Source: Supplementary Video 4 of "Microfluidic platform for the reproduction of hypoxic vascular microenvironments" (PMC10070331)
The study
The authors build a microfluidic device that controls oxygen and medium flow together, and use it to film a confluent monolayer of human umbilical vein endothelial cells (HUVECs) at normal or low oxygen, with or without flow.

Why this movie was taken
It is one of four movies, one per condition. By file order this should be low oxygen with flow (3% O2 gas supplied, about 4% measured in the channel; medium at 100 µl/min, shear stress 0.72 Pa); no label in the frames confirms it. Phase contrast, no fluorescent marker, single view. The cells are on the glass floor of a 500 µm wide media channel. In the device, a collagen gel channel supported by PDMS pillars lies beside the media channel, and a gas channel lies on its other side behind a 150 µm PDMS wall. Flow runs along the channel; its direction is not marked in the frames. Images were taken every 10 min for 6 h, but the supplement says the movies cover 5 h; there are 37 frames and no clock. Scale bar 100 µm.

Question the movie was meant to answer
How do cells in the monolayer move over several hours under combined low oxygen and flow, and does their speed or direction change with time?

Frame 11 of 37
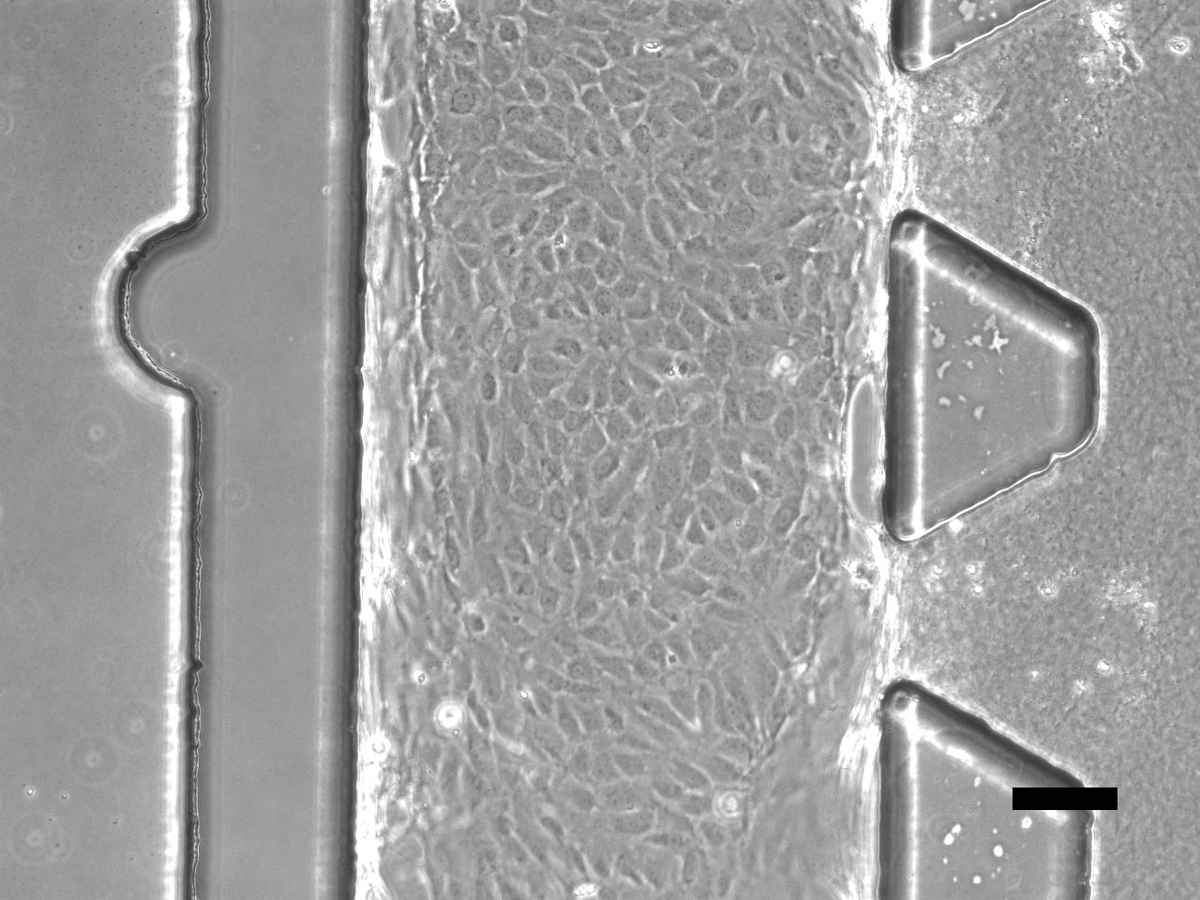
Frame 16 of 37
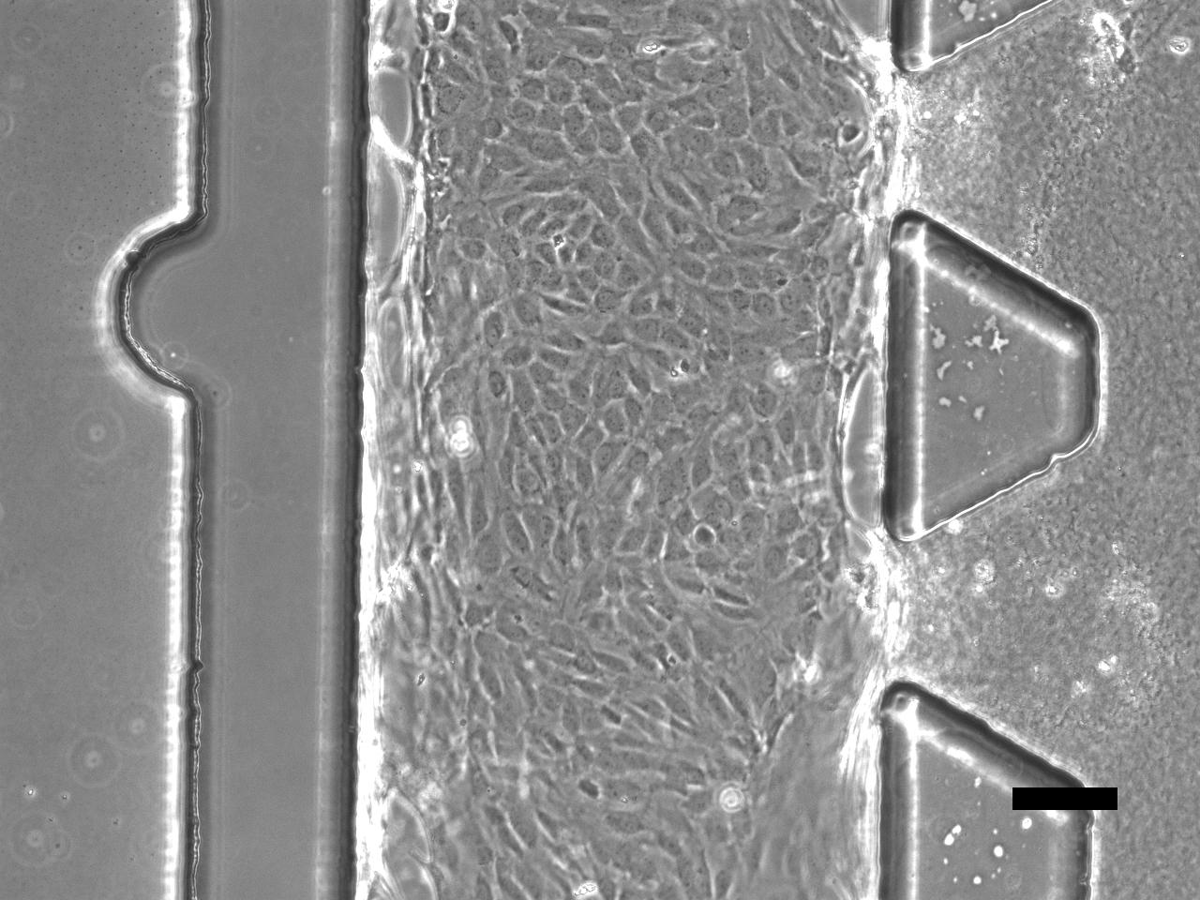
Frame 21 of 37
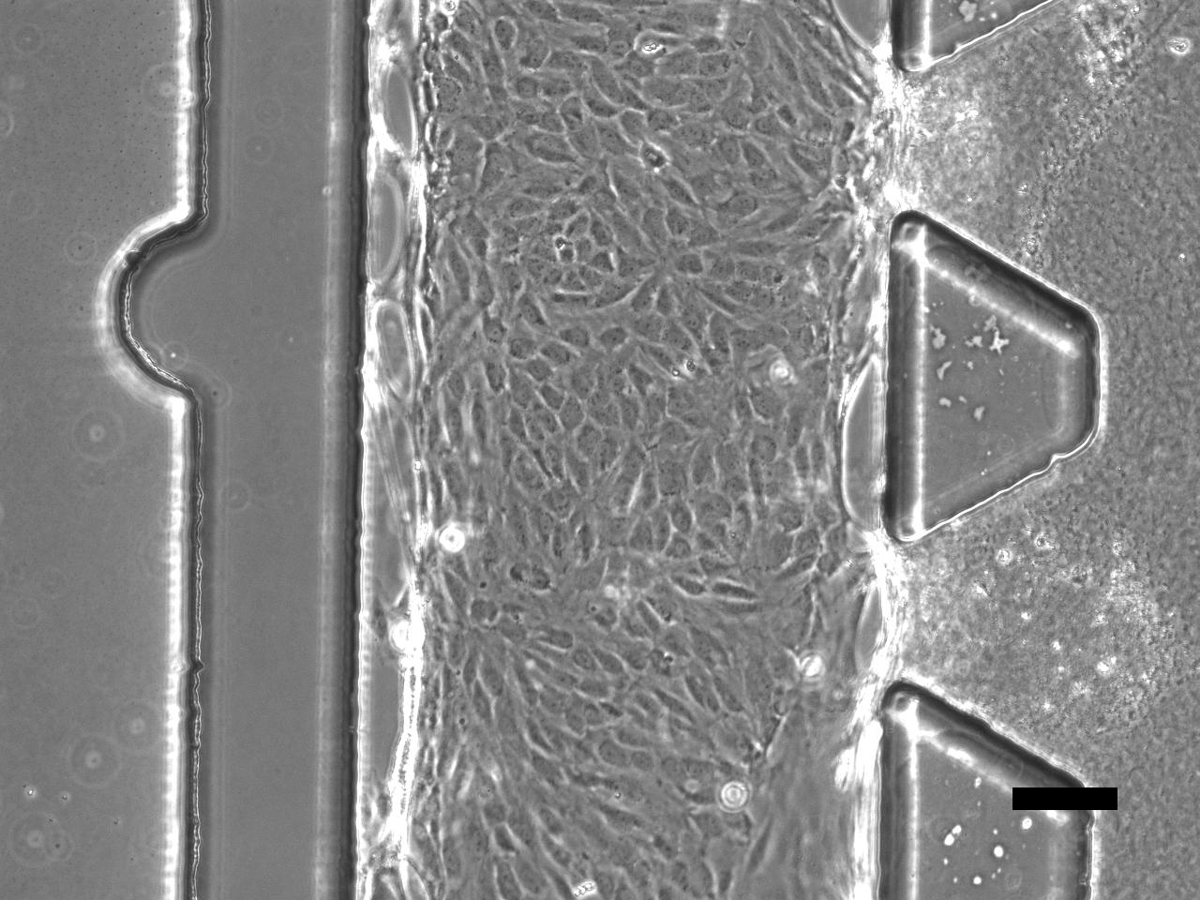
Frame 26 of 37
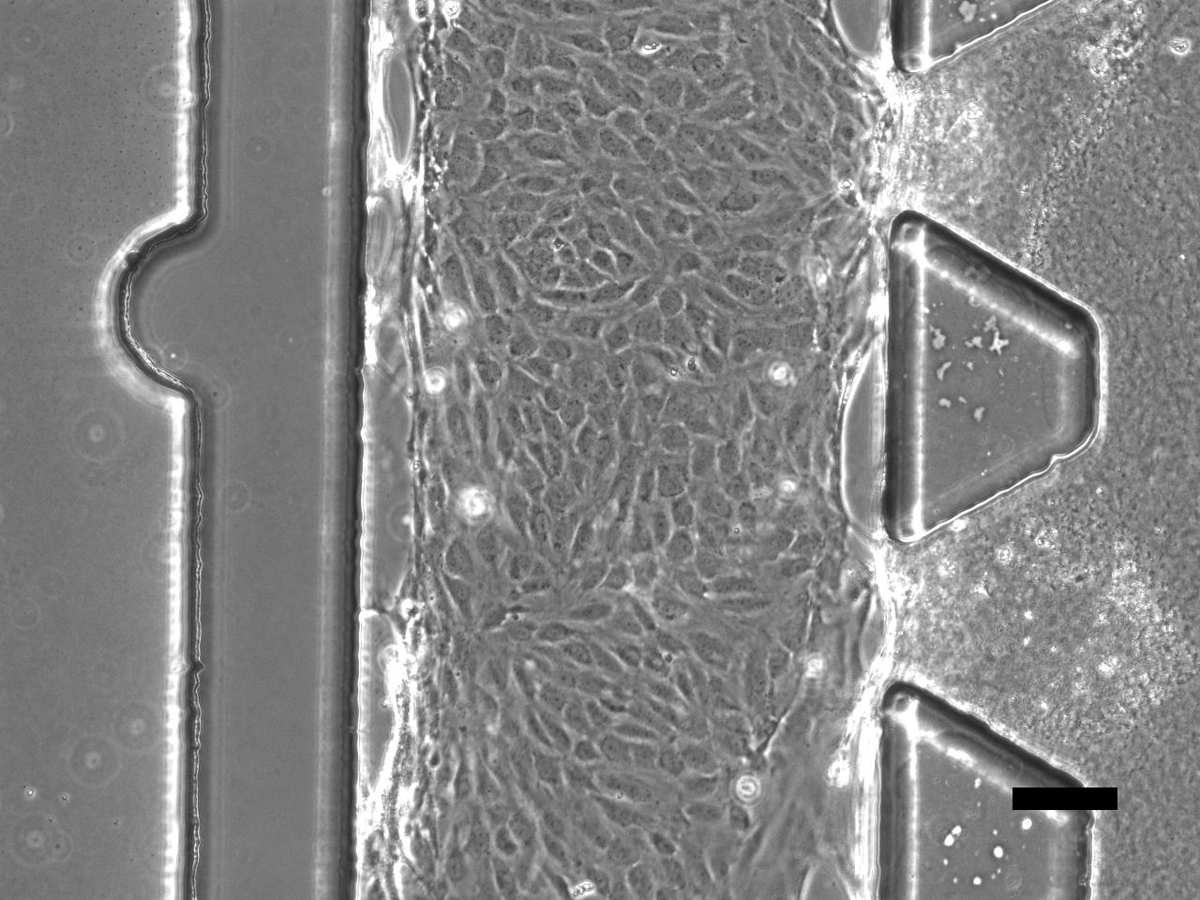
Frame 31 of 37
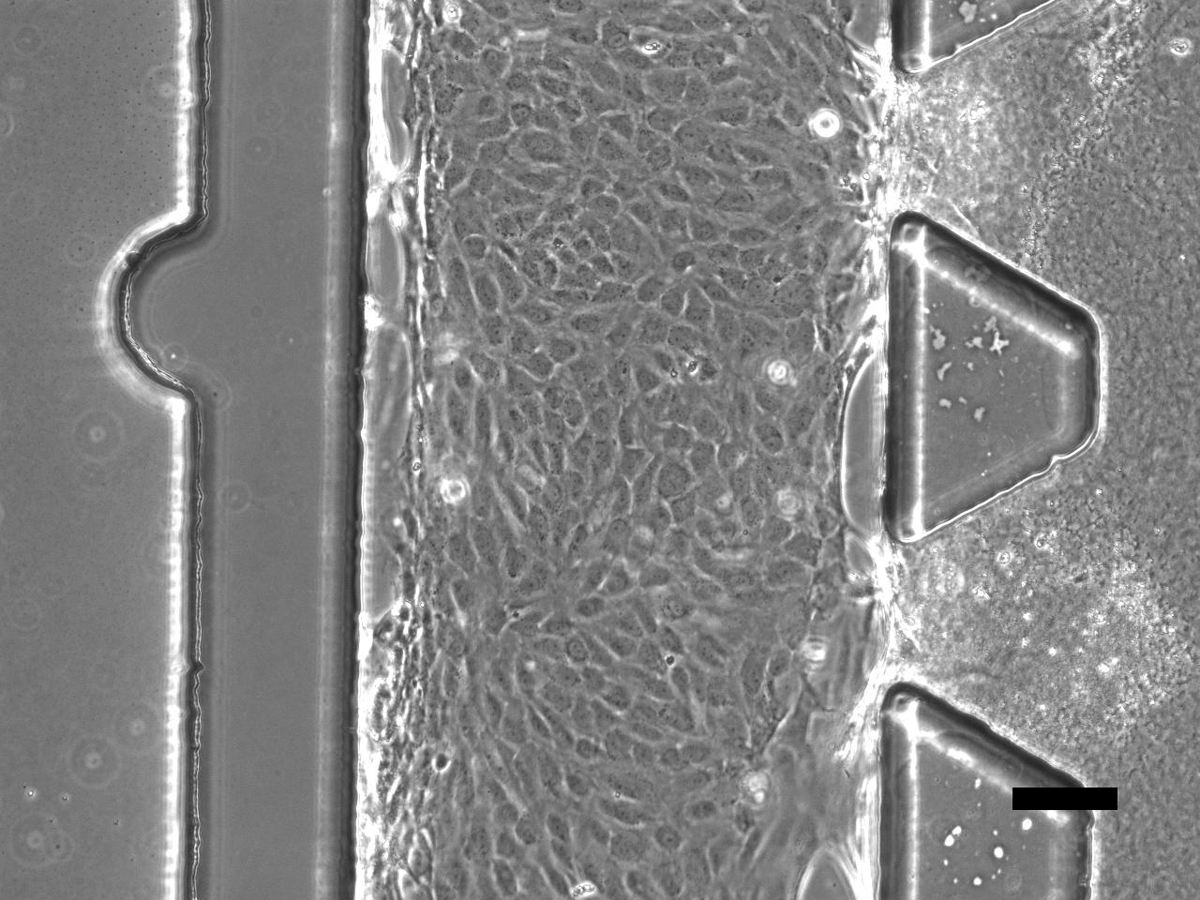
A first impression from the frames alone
The wall edge fails in jumps and is re-covered slowly, and the repair sometimes fails again. Seen: smooth lens-shaped spaces open within one 10 min interval (top lens at frames 11-12, lower pair at 17-18, middle stretch at about 23-24). Re-covering takes many frames (lower stretch, about 25-31), and an upper lens crossed by slender cells reopens by frame 31. Inference: a cohesive sheet under slowly rising tension may break clusters of wall adhesions in a stick-slip way, then respread. Shear could help lift the edge. The background does not describe this edge behaviour. My notes report comparable opening and closing in the other flow movie but not clearly in the static ones, with one field per condition.

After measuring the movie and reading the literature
Cell sheet peels suddenly from one wall
In one movie, the blood-vessel cells along one side wall of a tiny channel let go in four sudden local jumps; some gaps were slowly covered again, and one covered gap reopened.

Tests of cause cannot be run on these files: there is no tension readout, inhibitor, membrane image, faster imaging or density-matched replicate. What can be judged is what the wall does.

Along the gas-channel wall the endothelial sheet opens smooth spaces between one frame and the next four times: at frames 11-12, 15-16, 17-18 and, at a re-covered site, 30-31. At the last site texture fell from 0.0185 to 0.0077, recovered to 0.0237 and fell to 0.0081. Two further openings were not clear jumps; the middle stretch named at 23-24 had opened beneath strands at 18. Two sites were clearly re-covered and one of them reopened; the middle stretch stays largely open to the end.

The largest event cost 283 of about 900 wall pixels more than 15% of their brightness, and 107 were lost at the reopening; gains never exceeded 65. But the first lens registers only 15 pixels and the second 62, so smaller jumps rest on the images and local texture. In kymographs a bright band moves about 30 um off the wall in one interval and returns over about ten (by eye). Drift is small, and the centre does not jump at 17-18.

Curved, pinned edges and a recoiled band fit a tense sheet losing wall anchors. That is inference. Bare surface is likely in fresh gaps but unproven, and one reopening is not a stick-slip cycle.

Flow dependence is not established. Sudden peels occur on one of four gas walls. The other flow movie's gas-wall gap is present from frame 1 and fills in. Pillar-face lenses change size in that movie and in static Video 1, sampled too coarsely to judge abruptness. The static fields look sparser, and only this gas wall starts thick with cells, so density and wall coverage are confounded with condition. Simulated floor shear falls to zero at the side walls, which weakens but does not exclude lifting by flow.

The text searched and the figures opened (4, 5, S3, S7) do not report peeling; the paper says only bottom-glass cells were studied. Other figures were not opened. The nearest paper opened describes contractility-driven detachment of epithelial sheets from alginate tubes. What remains new is an endothelial, straight-wall example at finer time resolution, in one field. Its practical lesson is modest: cells near the wall here moved partly by recoil. Density-matched replicates imaged every 30-60 s, with membrane confocal and a contractility inhibitor, would decide the cause.

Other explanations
1. Cell crowding at the wall, rather than flow or oxygen, decides where peeling occurs (about 50%, overlaps the best reading). For: by eye both flow fields are denser than the static ones, and only this gas wall starts with thick bright cells. Density was not counted.
2. Flow or pump pressure pulse lifts a weak edge (about 20% as main cause). For: the only sudden peels are in a flow movie; slight pillar-side rise at 17-18. Against: openings are staggered (frames 12, 16, 18, 31); no centre response at 17-18; the other flow movie's gas-wall gap exists at frame 1 and fills in; floor shear falls to zero at the side walls. A local contribution is not excluded.
3. The spaces keep a thin cell layer (about 15% for fresh gaps). For: phase contrast cannot exclude it; except in lens A, texture falls less far. Against: sharp rims and newly visible wall corrugation.
4. Weak or uneven PDL/Matrigel wall coating: plausible cofactor, untested.
5. Focus, drift, splice or bubble (about 3%): checks argue against.

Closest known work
Nearest opened: PMC6398478 (passages). MDCK and J3B1A monolayers detach locally or generally from alginate tube walls, driven by contractile stress and enhanced by curvature. Same: confluent sheet leaving a confining wall. Differs: epithelium, curved hydrogel wall, days, no flow. Left as new here: an endothelial, straight PDMS-wall example with 4 openings each within one interval, 2 sites re-covered and 1 reopened; the passages read do not describe such peel and repair, but I did not read the whole paper.
Not opened: PMC13469578 (abstract), spontaneous holes inside MDCK monolayers on soft substrates, not at walls. PMC7699314 (abstract opening), PDMS hydrophobicity makes endothelial seeding challenging. PMC10908842 and PMC8475594 (abstract openings), endothelial collective migration at controlled oxygen; no wall peeling in the openings seen.

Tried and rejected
Smooth-area segmentation missed most visible lenses, so it failed its positive control and was dropped. The LoG run in a check had a filter error and was redone in a check. Automatic edge tracks in a check were cut off in the output, so speeds are read by eye. Brightness drops at the other gas walls peak at 15, 0 and 4 px, but those walls start without bright cells, and the same measure gave only 15 px for the visible lens A here, so this is not a valid negative; visual inspection carries the comparison. Texture drops there reach 75, 76 and 62 px without visible peels. Common jolt: no centre response at 17-18, slight pillar-side rise; gel differences rise at 14-15, 24-25 and 26-27, cause unknown. 'Flow-only' rejected because static Video 1 has changing pillar-face lenses. A rising-tension or stick-slip cycle is not supported.

